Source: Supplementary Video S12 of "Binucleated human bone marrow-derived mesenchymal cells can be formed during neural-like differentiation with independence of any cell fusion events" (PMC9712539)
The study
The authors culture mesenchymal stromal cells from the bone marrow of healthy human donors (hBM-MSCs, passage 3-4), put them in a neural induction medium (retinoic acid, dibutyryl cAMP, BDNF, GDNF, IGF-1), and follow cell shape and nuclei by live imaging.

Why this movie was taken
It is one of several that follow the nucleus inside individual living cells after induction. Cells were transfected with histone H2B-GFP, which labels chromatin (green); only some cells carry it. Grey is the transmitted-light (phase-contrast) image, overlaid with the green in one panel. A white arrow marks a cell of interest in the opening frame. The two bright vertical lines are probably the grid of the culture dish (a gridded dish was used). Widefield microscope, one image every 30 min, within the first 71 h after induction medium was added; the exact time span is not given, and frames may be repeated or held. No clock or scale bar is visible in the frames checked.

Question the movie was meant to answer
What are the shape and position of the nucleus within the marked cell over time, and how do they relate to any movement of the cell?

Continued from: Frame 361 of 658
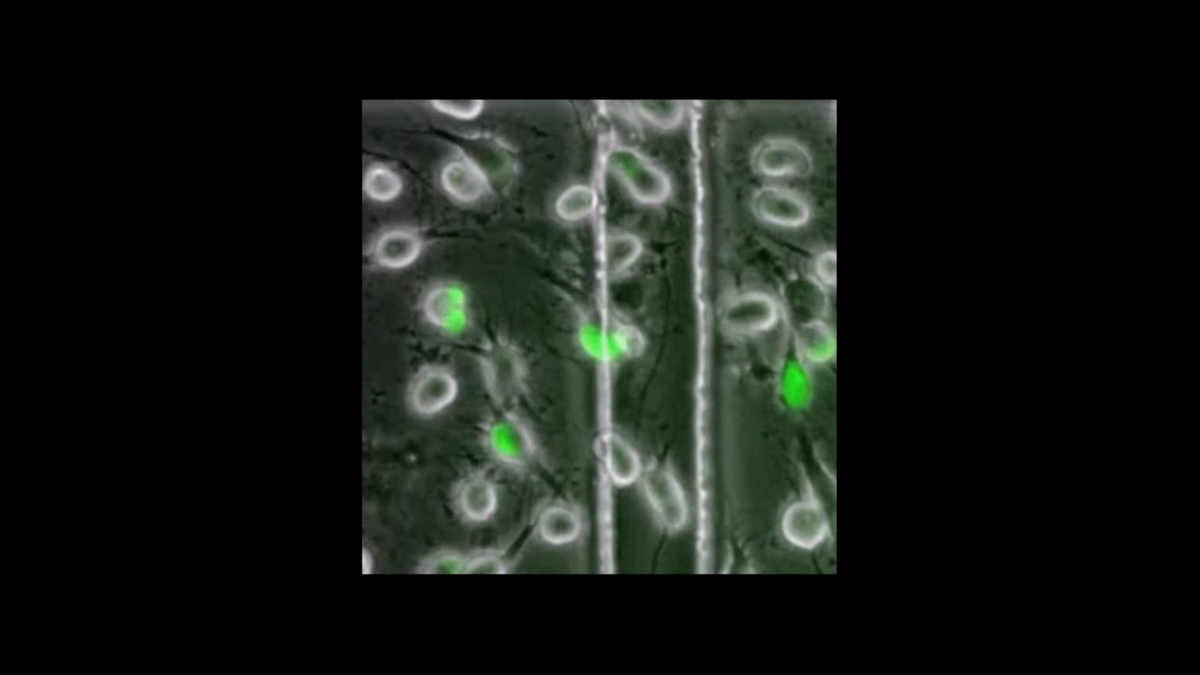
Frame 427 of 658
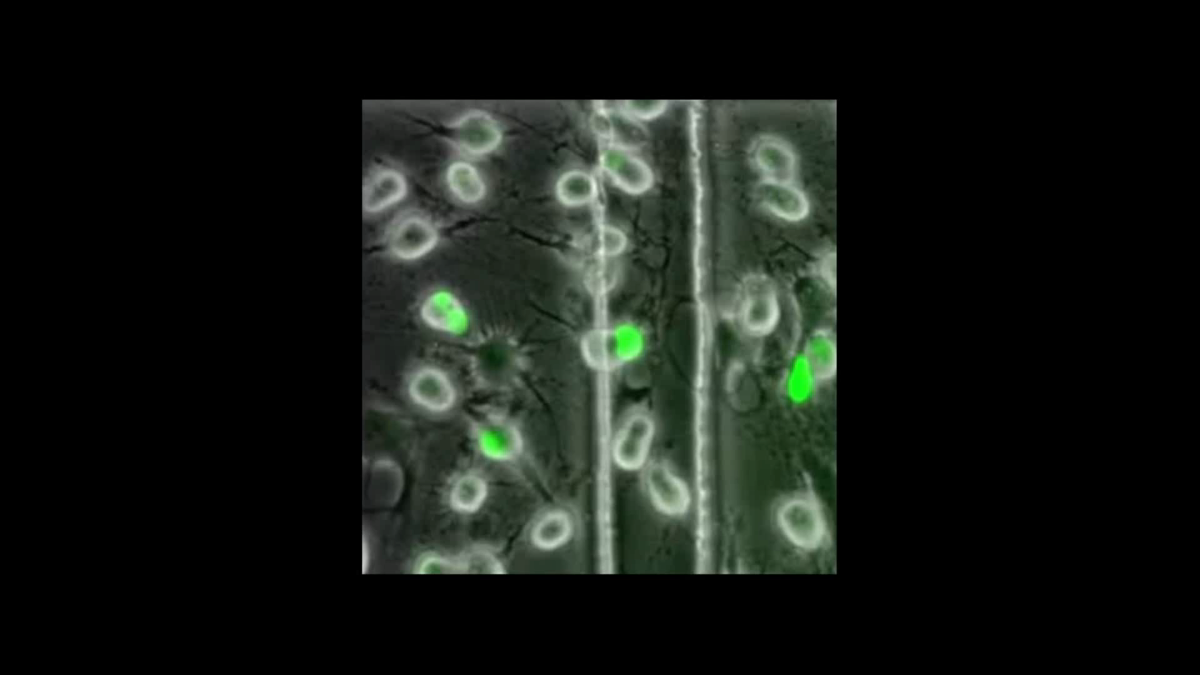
The marked cell rounds up and its nucleus then moves to one side of it, the first clear evidence of nuclear displacement within this cell. The kidney-shaped nucleus first swings back upright, free of the small neighbour that had touched it. A bright halo then closes around it, and within about two imaging steps the chromatin slides to one end of the haloed body, bulges outward there, and stays. The opposite edge of the body remains near the grid line, so the nucleus travels about its own width with little cell migration. Its hollow fills out and it becomes compact and smooth, as expected when rounding releases flattening tension; no condensed chromosomes suggest mitosis. Cortical contraction, or motors acting through LINC, could push it aside. In other induced bone-marrow stromal cells, nuclei moving inside rounded cells also raise such protrusions (PMC10848534).

The polarised cell with the tapered process also rounds, its nucleus still opposite the process. The two-lobed nucleus shifts along its cell's edge. The ragged cell between them flattens into a dark centre with radiating spikes, possibly retraction fibres or filopodia.

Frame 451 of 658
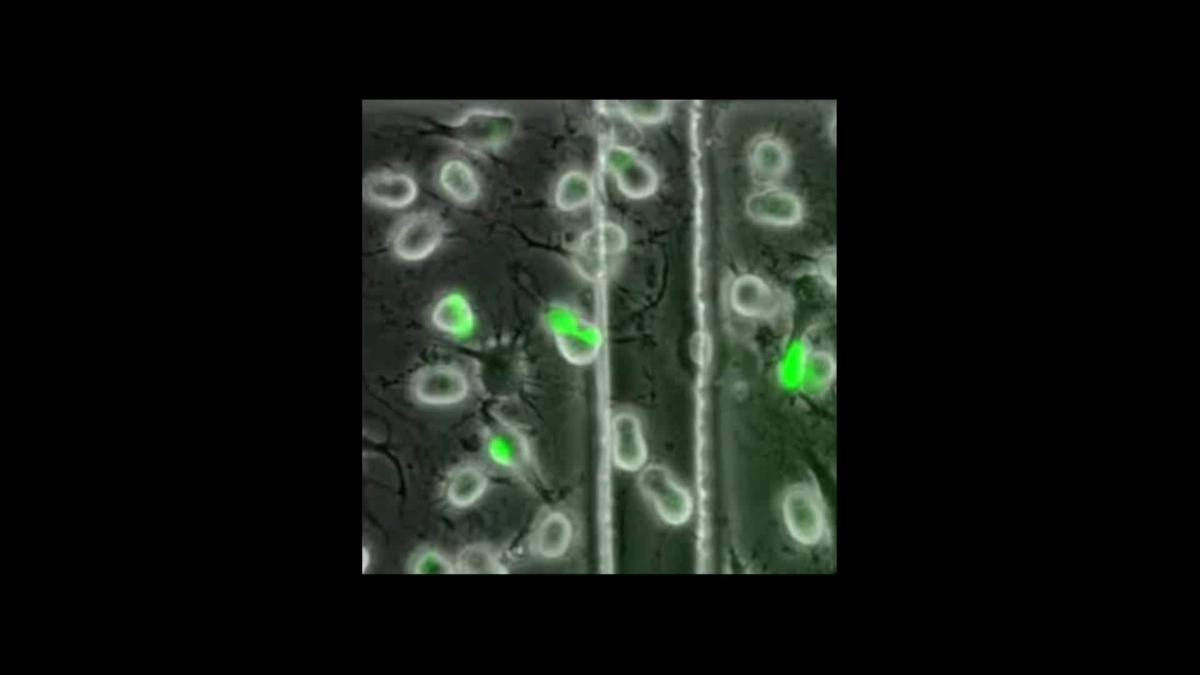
The marked cell now does both things the movie asks about: its nucleus reshapes inside it, then the cell body moves. The compact nucleus first becomes concave toward the cell's centre. It then appears abruptly along another side of the haloed body as a two-lobed bar, one lobe protruding beyond the rim. That step probably spans a single 30 min interval. Afterwards the body crosses to the other side of the grid line, the protruding lobe leading toward a thin dark process, the lobes still joined by a neck.

Cortical contraction or a dense cytoplasmic core could press the nucleus outward, while motors draw it around the edge; neither is labelled. The chromatin lacks condensed chromosomes, so this looks like interphase deformation rather than division.

The earlier two-lobed nucleus likewise merges into a crescent along its cell's edge, showing that lobing can reverse. Near the upper margin, a rounded cell flattens and elongates, its dim nucleus opposite its dark process.

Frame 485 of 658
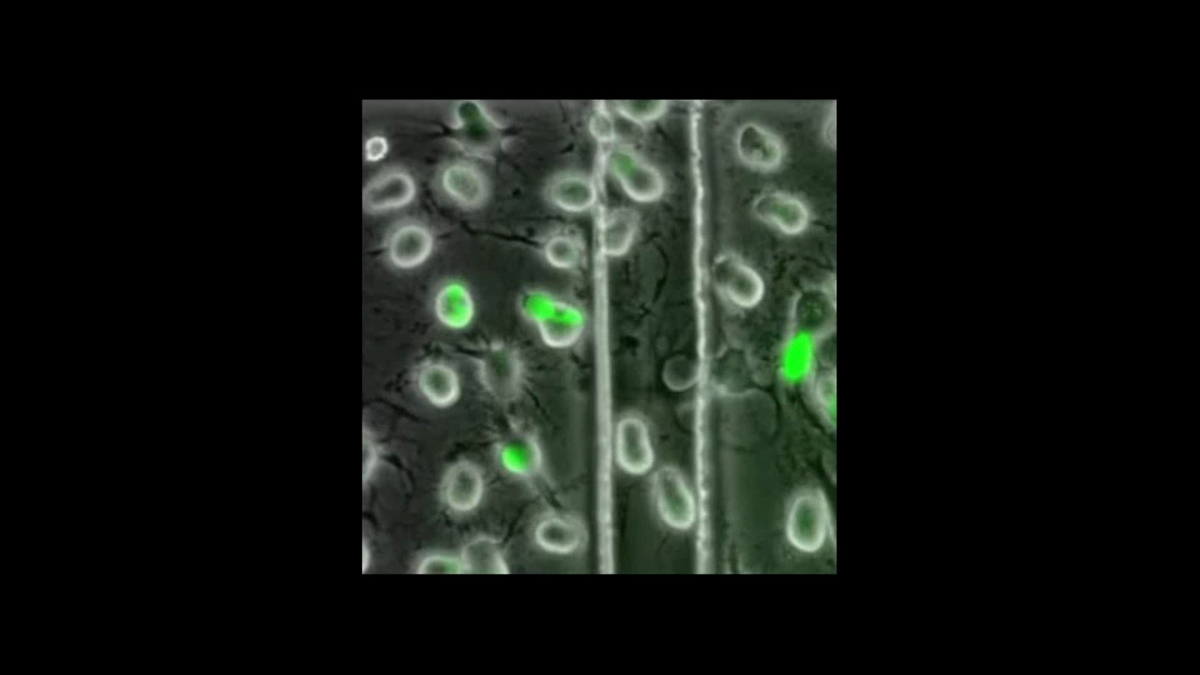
The marked cell keeps crawling away from the grid line with its nucleus at the front: cell body and chromatin shift together by roughly a third of the nucleus's length, mostly early, then slow. The nucleus therefore keeps its off-centre place while the cell moves, as if anchored to the cortex or pulled toward the leading side. The neck between its lobes thickens into a straighter bar with a small dark spot, perhaps a nucleolus or a fold, before the outline becomes more lobed again. This continuity supports one flexible interphase nucleus rather than division. The thin process ahead disappears, so it may have retracted or been absorbed.

The crescent nucleus first bulges a lobe past its cell's rim, then draws back to nearly fill the haloed cell, so such protrusion reverses. Near the upper margin, the dim nucleus swings to the top of a dark cell with processes on both sides. The spiky cell loses its dense centre. Across the grid, the teardrop nucleus plumps into an oval as its dimmer neighbour moves away.

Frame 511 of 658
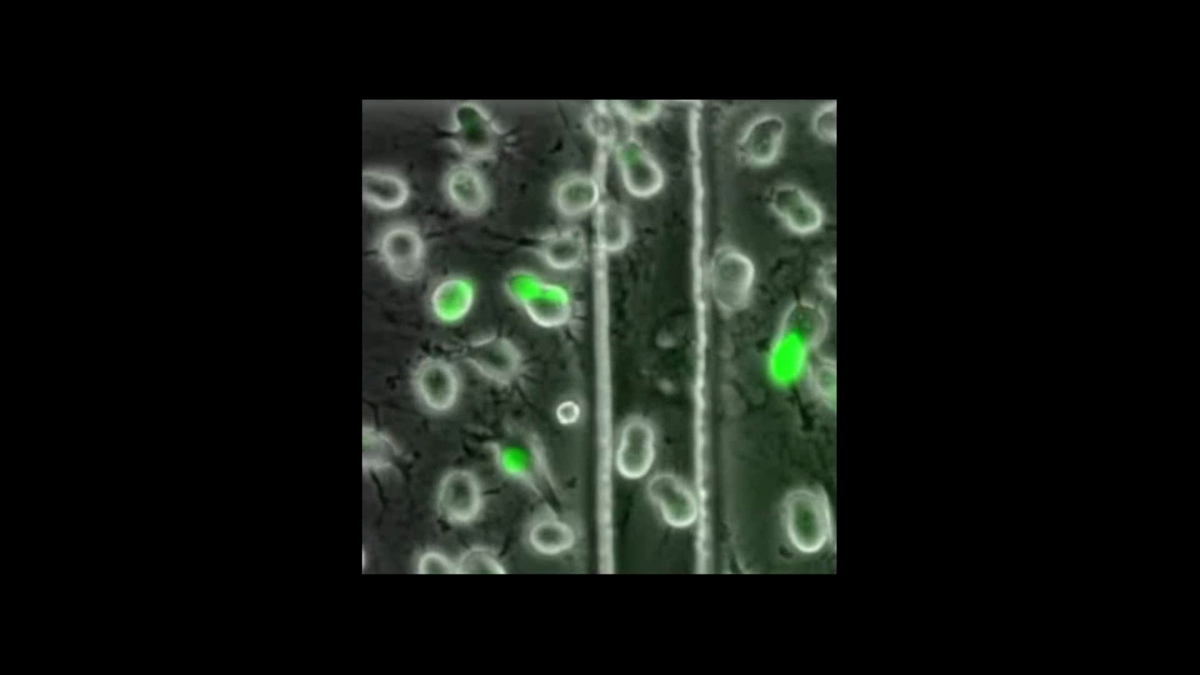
The marked cell crawls again with its nucleus still in front. Body and chromatin move together away from the grid line by roughly a third to 40% of the nucleus's length, mostly in one step mid-interval, and then nearly stop. Thin spikes become visible at the rear after that step, as expected of retraction fibres left where adhesions release, which supports real migration. The nucleus stays a two-lobed bar along the leading edge, one lobe still protruding, so the cell moves without recentring it. Anchorage to the cortex or forward pull through LINC could hold it there; dense rear cytoplasm could also push it forward.

The spiky cell, previously radial, becomes wedge-shaped, narrowing to one side with spikes mainly on the other, so it polarises without rounding. The cell below it keeps its compact nucleus opposite its tapered process. Across the grid, the bright nucleus plumps further while its dimmer neighbour gains a brighter rim, again pairing shape change with limited travel.

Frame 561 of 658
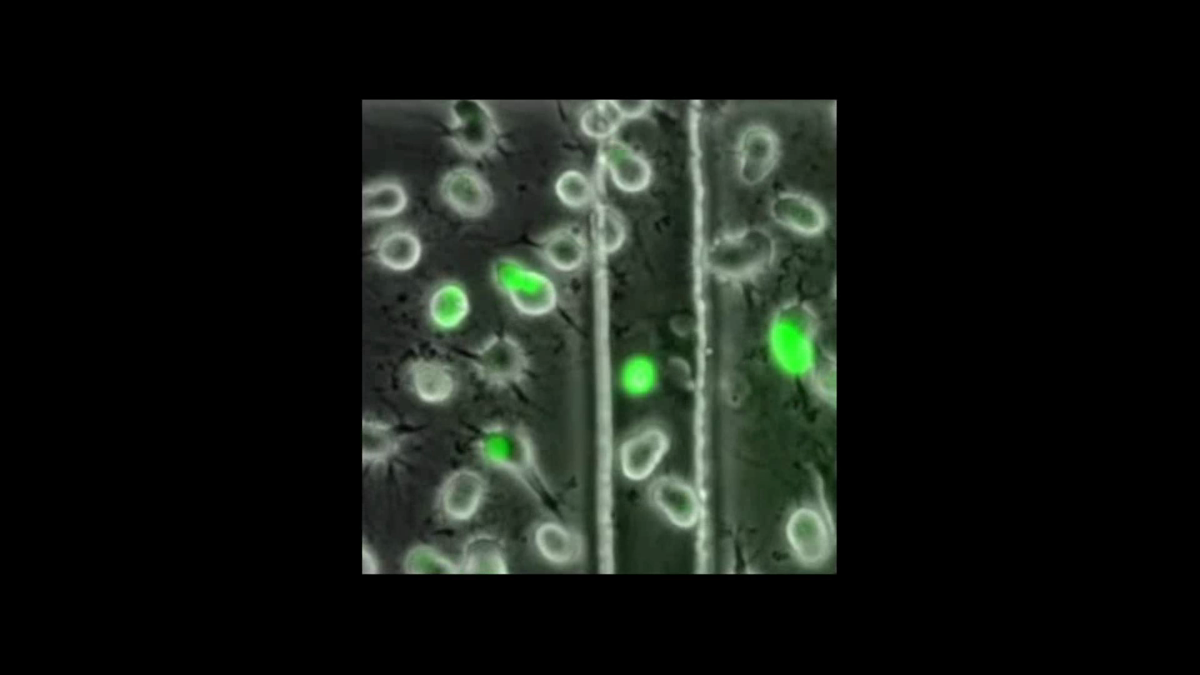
The marked cell keeps crawling away from the grid line with its nucleus leading. Cell and chromatin advance together by about a third of a nuclear length, in small early and late steps with a slight recoil between them. A thin dark process now trails from the rear, so the cell is polarised with its nucleus opposite the tail. The chromatin swings from lying across the front toward the cell's long axis and becomes a shorter, still lobed bar, as expected if forward pull or cortical squeezing loads it lengthwise.

The cell below shows how a process can lengthen here: its nucleus and body back away while the process tip stays put, so the process is drawn out from a fixed adhesion rather than growing. The spiky cell reverts from wedge to radial star, so its polarity was temporary. Between the grid lines, a round, labelled body appears abruptly, probably a detached cell drifting in.

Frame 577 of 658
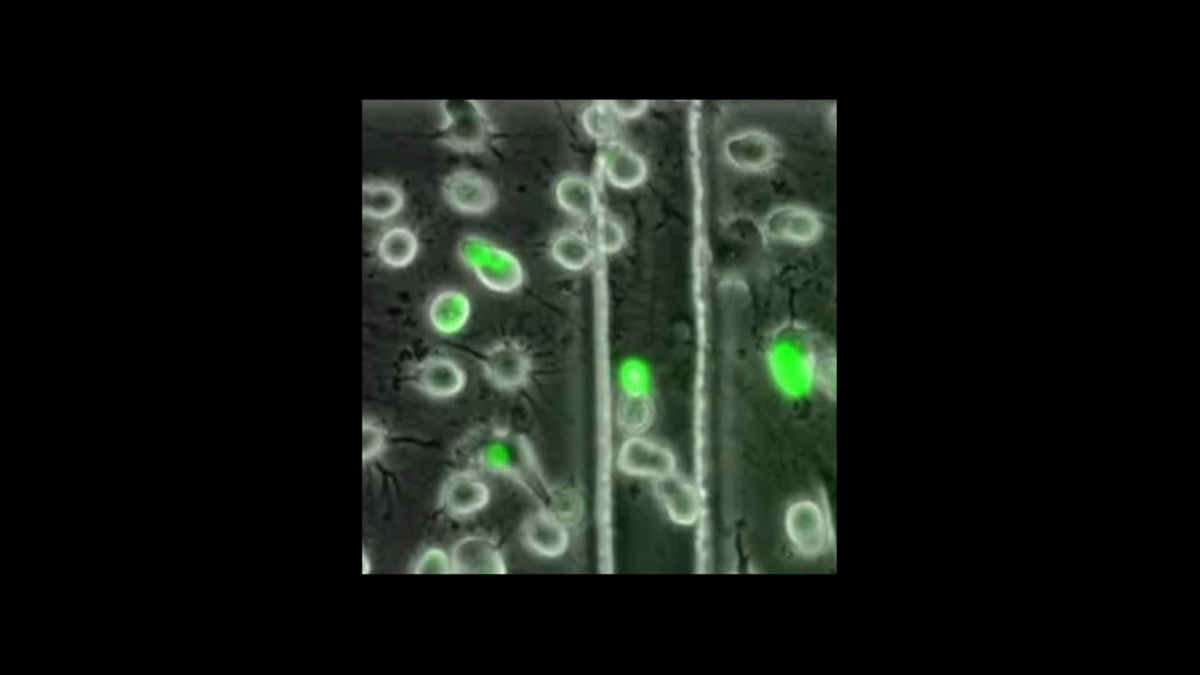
The marked cell makes another migration step with its nucleus in front. After a small early shift, cell and chromatin jump together, away from the grid line, by more than half a nuclear length in total. As the body advances, its trailing process becomes longer, thinner and fainter while the tip follows less far, so the tail is probably being stretched as its adhesion gives way. The chromatin first smooths into a bar along the cell's axis, then becomes two-lobed again after the jump, one lobe still beyond the bright rim. This reversible deformation would fit cortical squeezing or forward pull during movement, though neither force is labelled.

Across the grid, the bright nucleus and its cell also move together by roughly a third of a nuclear length, leaving a dark process on the side opposite the nucleus. The cell with the tapered process partly loses its rim and spreads raggedly, its process still attached. The round labelled body changes place abruptly between images, supporting a loose, drifting cell, though more than one is possible.

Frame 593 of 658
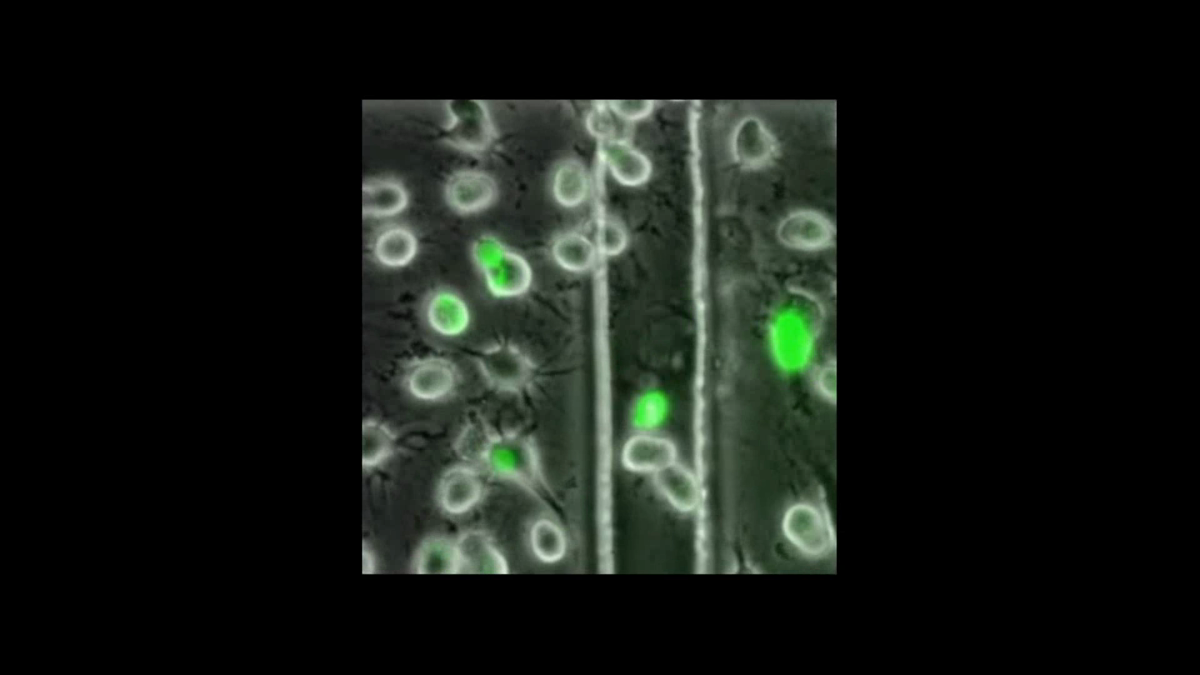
The marked cell stops advancing and slips back toward the grid line, by roughly a sixth of its nucleus's length over two imaging steps. Its chromatin first narrows at the neck into two clear lobes. The outer lobe then rounds beyond the rim, while the inner one lies along one side of the haloed body, turning the whole nucleus more upright. A still-attached tail pulling the contracting body back could cause this, with cortical pressure holding one lobe outside. The lobes still appear joined and show no condensed chromosomes.

Across the grid, the bright nucleus and its cell also reverse, moving about 40% of a nuclear length toward the process they had left behind. That process disappears, perhaps absorbed, and a thin strand behind the nucleus is exposed, then fragments. The nucleus is at the rear in this move, but the move only undoes and slightly overshoots the previous step while the cell's rim opens. Recoil or spreading therefore explains it as well as migration does.

The tapered cell's nucleus shifts slightly toward its process, whose tip is now clear of a drifting body that had overlapped it, so outgrowth is unproven.

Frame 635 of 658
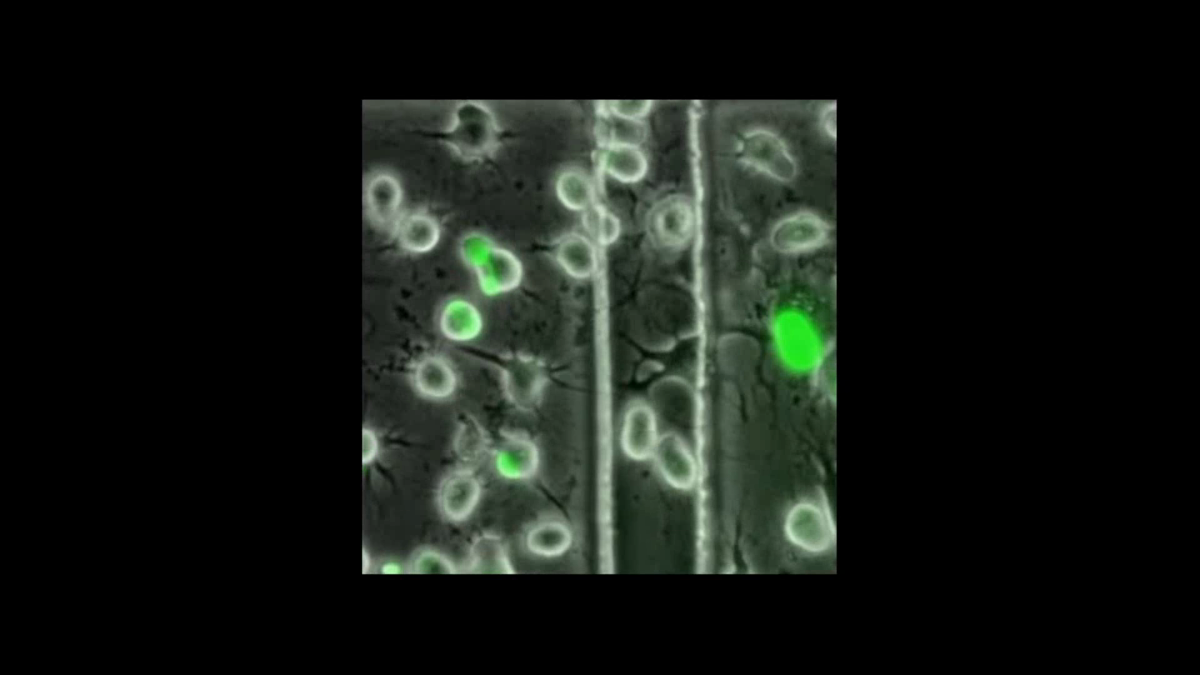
The marked cell slips back once more toward the grid line, then reverses and creeps away from it. It recoils by roughly 30% of its nucleus's length in one early step, then regains that and slightly more in small steps. Its nucleus keeps its place throughout, one lobe facing outward beyond the rim, so brief reversals of the body do not recentre it. The inner lobe shrinks to a small knob at the body's lower edge, turning the chromatin into a dumbbell still joined by a thin neck. Cortical squeezing or opposing pulls could produce this. A round labelled body briefly beside the outer lobe is probably the drifting cell, not a nuclear fragment, because both lobes persist before and after.

Across the grid, the bright nucleus's cell loses its remaining rim and spreads into a flat sheet with granules beside the nucleus, whose outline grows by roughly 15%, as expected if spreading flattens it. The tapered cell instead rounds up, leaving its process as a thin remnant while its nucleus becomes a cap on the opposite side. The spiky cell shifts toward the grid while its rear process stays anchored and is drawn out longer, so lengthening again comes from body movement rather than tip growth.

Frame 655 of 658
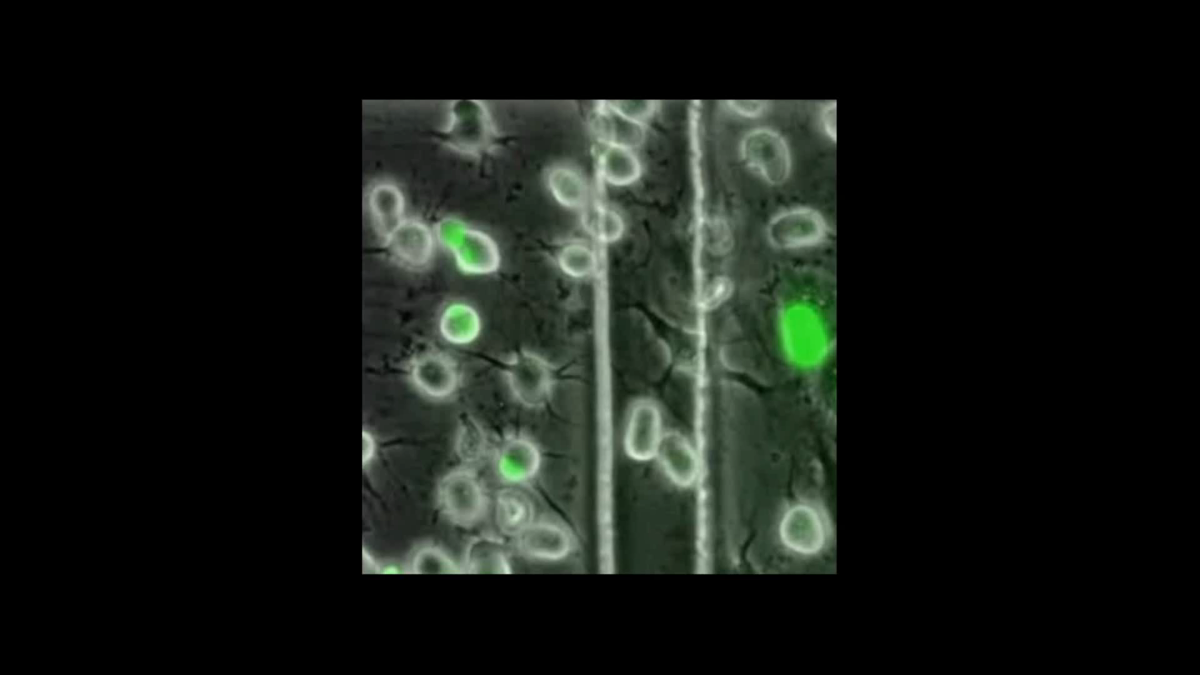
The marked cell resumes its advance away from the grid line with its nucleus still leading. Body and chromatin travel together by roughly half a nuclear length, in two successive imaging steps, or about an hour at one image per 30 min. During this advance the inner lobe swings from a knob at the body's lower edge into the cell body and broadens, so the two-lobed nucleus lines up with the direction of travel as the body lengthens. Forward pull on the envelope, or cortical forces squeezing it along this axis, would fit. The outer lobe stays joined and beyond the rim, now close to a neighbour that has begun to flatten. Migration therefore goes with a realignment of this interphase nucleus that does not recentre it.

The tapered cell keeps its cap-shaped nucleus opposite its process, which looks longer and darker though the body hardly moves. Outgrowth is possible, but the neighbour at its tip also shifts and may have uncovered it. Across the grid, the bright nucleus only turns more upright.

